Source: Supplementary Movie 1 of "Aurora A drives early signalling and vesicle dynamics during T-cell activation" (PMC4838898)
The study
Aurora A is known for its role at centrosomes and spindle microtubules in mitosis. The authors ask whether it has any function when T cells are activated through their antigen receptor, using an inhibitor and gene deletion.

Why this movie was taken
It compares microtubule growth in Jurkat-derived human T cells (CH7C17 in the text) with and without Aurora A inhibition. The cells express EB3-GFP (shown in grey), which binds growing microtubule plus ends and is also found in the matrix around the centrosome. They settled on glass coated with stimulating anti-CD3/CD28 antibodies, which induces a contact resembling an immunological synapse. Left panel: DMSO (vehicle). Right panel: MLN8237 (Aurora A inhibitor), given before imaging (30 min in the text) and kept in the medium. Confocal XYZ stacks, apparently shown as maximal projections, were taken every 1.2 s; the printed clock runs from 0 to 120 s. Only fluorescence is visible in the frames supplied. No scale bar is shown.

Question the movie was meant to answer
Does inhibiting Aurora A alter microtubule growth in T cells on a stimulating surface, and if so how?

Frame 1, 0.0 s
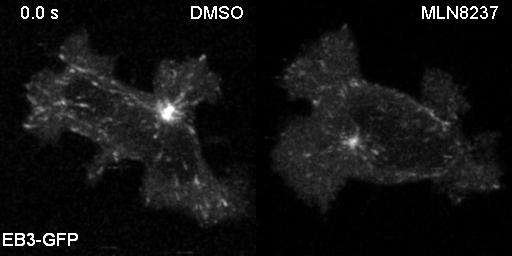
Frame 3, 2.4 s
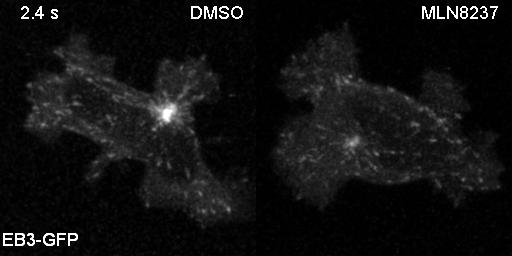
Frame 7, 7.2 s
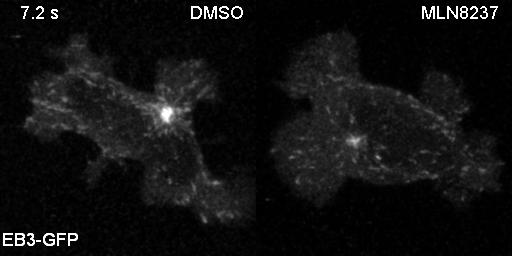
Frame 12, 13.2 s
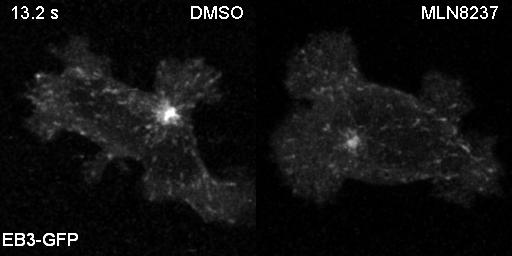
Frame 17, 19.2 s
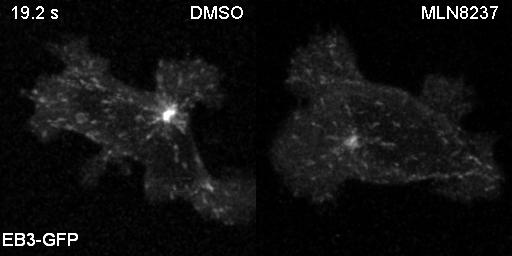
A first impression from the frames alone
The inhibited cell has a thin aster but a normally populated periphery. The inhibited centrosome stays weaker and has sparser rays in every frame shown, yet EB3 comets persist along its margins, across the probable nuclear region and at its far end. The notes' counts put comets elsewhere at similar numbers once reporter level is allowed for. A simple fall in centrosomal nucleation should also thin the periphery, unless surviving tips grow for longer or other sites compensate. Alternatives are less EB3 held in the centrosomal matrix, or young tips leaving the crowded zone sooner. The notes' tracking found faster advance inside the inhibited aster, which fits quicker clearance, but with one cell per condition and unequal expression the cause is open. Aurora A's role in recruiting nucleating material is established for mitosis; extending it to this interphase contact is inference.

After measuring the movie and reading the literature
Drugged cell: thinner aster, rim thinned less
In one Aurora A-inhibited T cell the microtubule centre is weaker and growing tips are sparser everywhere than in one control cell, a little less so at the rim; the general loss of tips repeats in the paper's other movies, but a spared rim does not repeat clearly.

A T cell spread on an activating surface grows microtubules outward from its centrosome, and EB3-GFP marks each growing tip as a moving comet. The first reader proposed that the inhibited cell has a thin aster but a normal periphery. The claim's two missing tests come first: matched cells and a gamma-tubulin stain cannot be had from these files, and the search for a spared rim in the other movies mostly came out against it.

In this movie, one cell per condition, the inhibited centrosome is about six times brighter than outer cytoplasm, against at least nine times in the control, in 11 of 11 sampled frames. Comets near it are at 0.69 of control density, lower in all six directions. Beyond 50 pixels both cells show about 67 comets per frame, but the inhibited cell is larger, so its density is 0.86 of control. Relative sparing holds at five of five thresholds, and crowding does not create it. Yet outer sectors overlap between cells, track starts fall 37% at middle distance, and crossings at 90 pixels fall more than near the aster. The periphery is thinned, by some measures as much as the aster.

Comets in the inhibited cell advance about a quarter faster, except by correlation in the outermost ring. Quicker clearance could then explain most of the thin aster, since low-threshold crossings are 0.81-0.89 of control; at a stricter threshold they are 0.46-0.68, so normal departure is not shown. Longer-lived tips are not supported.

Elsewhere, fewer tips repeats in five of five treated-versus-control comparisons. A spared rim is absent in four of four mouse comparisons. In the Jurkat TIRF pair it appears per area (outer/inner 1.46) but not in raw counts. Faster growth is absent in both TIRF pairs, and the Jurkat inhibited cell is slower. A weak centrosome is not clear in the mouse movie.

The paper already reports the main biology in many cells: less EB3 at tips and fewer tips emerging from the centrosome, with slower growth in knockout cells. It plots no radial distribution. Its slices show that this pair differs in height and form, so projections compare poorly. The nearest precedent opened is Cep192 loss, with a thin aster and a kept comet total; fewer, faster comets are known after gamma-TuRC loss in worm gut.

My reading is the published effect in one unmatched pair. What is seen is a thinner aster and a mildly spared rim; the cause is untested.

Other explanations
(1) Quicker clearance (about 20% as the main reason for the sparse aster in this cell). Seen: density 0.69 times speed about 1.27 gives about 0.88, near the low-threshold crossings of 0.81-0.89. Against: crossings fall to 0.46-0.68 at the stricter threshold; speed is higher in 0 of 2 TIRF pairs (Jurkat 0.177 control vs 0.112 um/s MLN; mouse 0.215 WT vs 0.221 KO, one cell each); the paper reports slower growth in KO cells, 0.140 vs 0.190 um/s. My mouse pair does not reproduce that slowing.
(2) Less EB3 held in the centrosomal matrix (about 10%). Fits the weak core; movie 2 shows no clear loss. Tips and matrix cannot be separated here.
(3) Less centrosomal nucleation offset by other sites (about 10%). For: outward-pointing far tracks are 73% vs 88% (83 vs 91% at the stricter threshold). Against: the cell outline bends margin-following tracks, no second origin was seen, inward tracks are only about 5-6%, and the mouse movies show no sparing.
(4) Longer-lived tips: evidence is against; mean track length 5.8 vs 6.3 frames, shorter in MLN, though limited by tracking losses.

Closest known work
PMC4838898 (source, opened): same drug, cells and loss of tips; no radial analysis.
PMC4074188 (opened; nearest known): Cep192 knockdown in interphase U2OS cuts comet emergence from the centre about 3-fold with no change in comets per cell, other sites such as the Golgi nucleating instead. Same as the claimed pattern (thin aster, kept total); differs in protein and cell, and speed there is slightly lower.
PMC6103517 (opened): worm gut. AIR-1/Aurora A loss lowers gamma-TuRC at mitotic centrosomes; gamma-TuRC loss at a non-centrosomal site leaves fewer, faster EBP-2 comets, read as competition for a limited pool. Faster comets belong to the gamma-TuRC-depleted genotypes.
PMC9879976 (abstract only): ch-TOG needed for gamma-TuRC at interphase centrosomes.
Left as new: only the mild relative sparing of the rim in one Jurkat pair, with an ambiguous second pair. My searches found no radial comet map after Aurora A inhibition in T cells.

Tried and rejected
Spliced or repeated frames: no sign, frame differences change smoothly. Bleaching: similar in both panels. Saturation: DMSO core only; makes the true contrast larger. Crowding: injected comets run against the finding. False links: shuffled control is substantial at the low threshold, so speed was cross-checked by correlation. Separate display scaling cannot be excluded; cytosol-relative thresholds were used. First TIRF tracking run returned nothing, rerun smaller. TIRF inset core intensity unreliable, most chosen peaks lay at crop edges, not used. TIRF centres were set by hand and the hull comes from the tracks, which can inflate outer density in a sparse cell. My first draft said 0 of 5 movies repeated any of it and that TIRF tips fell equally at all radii; the new radial count corrects both. Main-movie speeds are in pixels because no scale is printed.

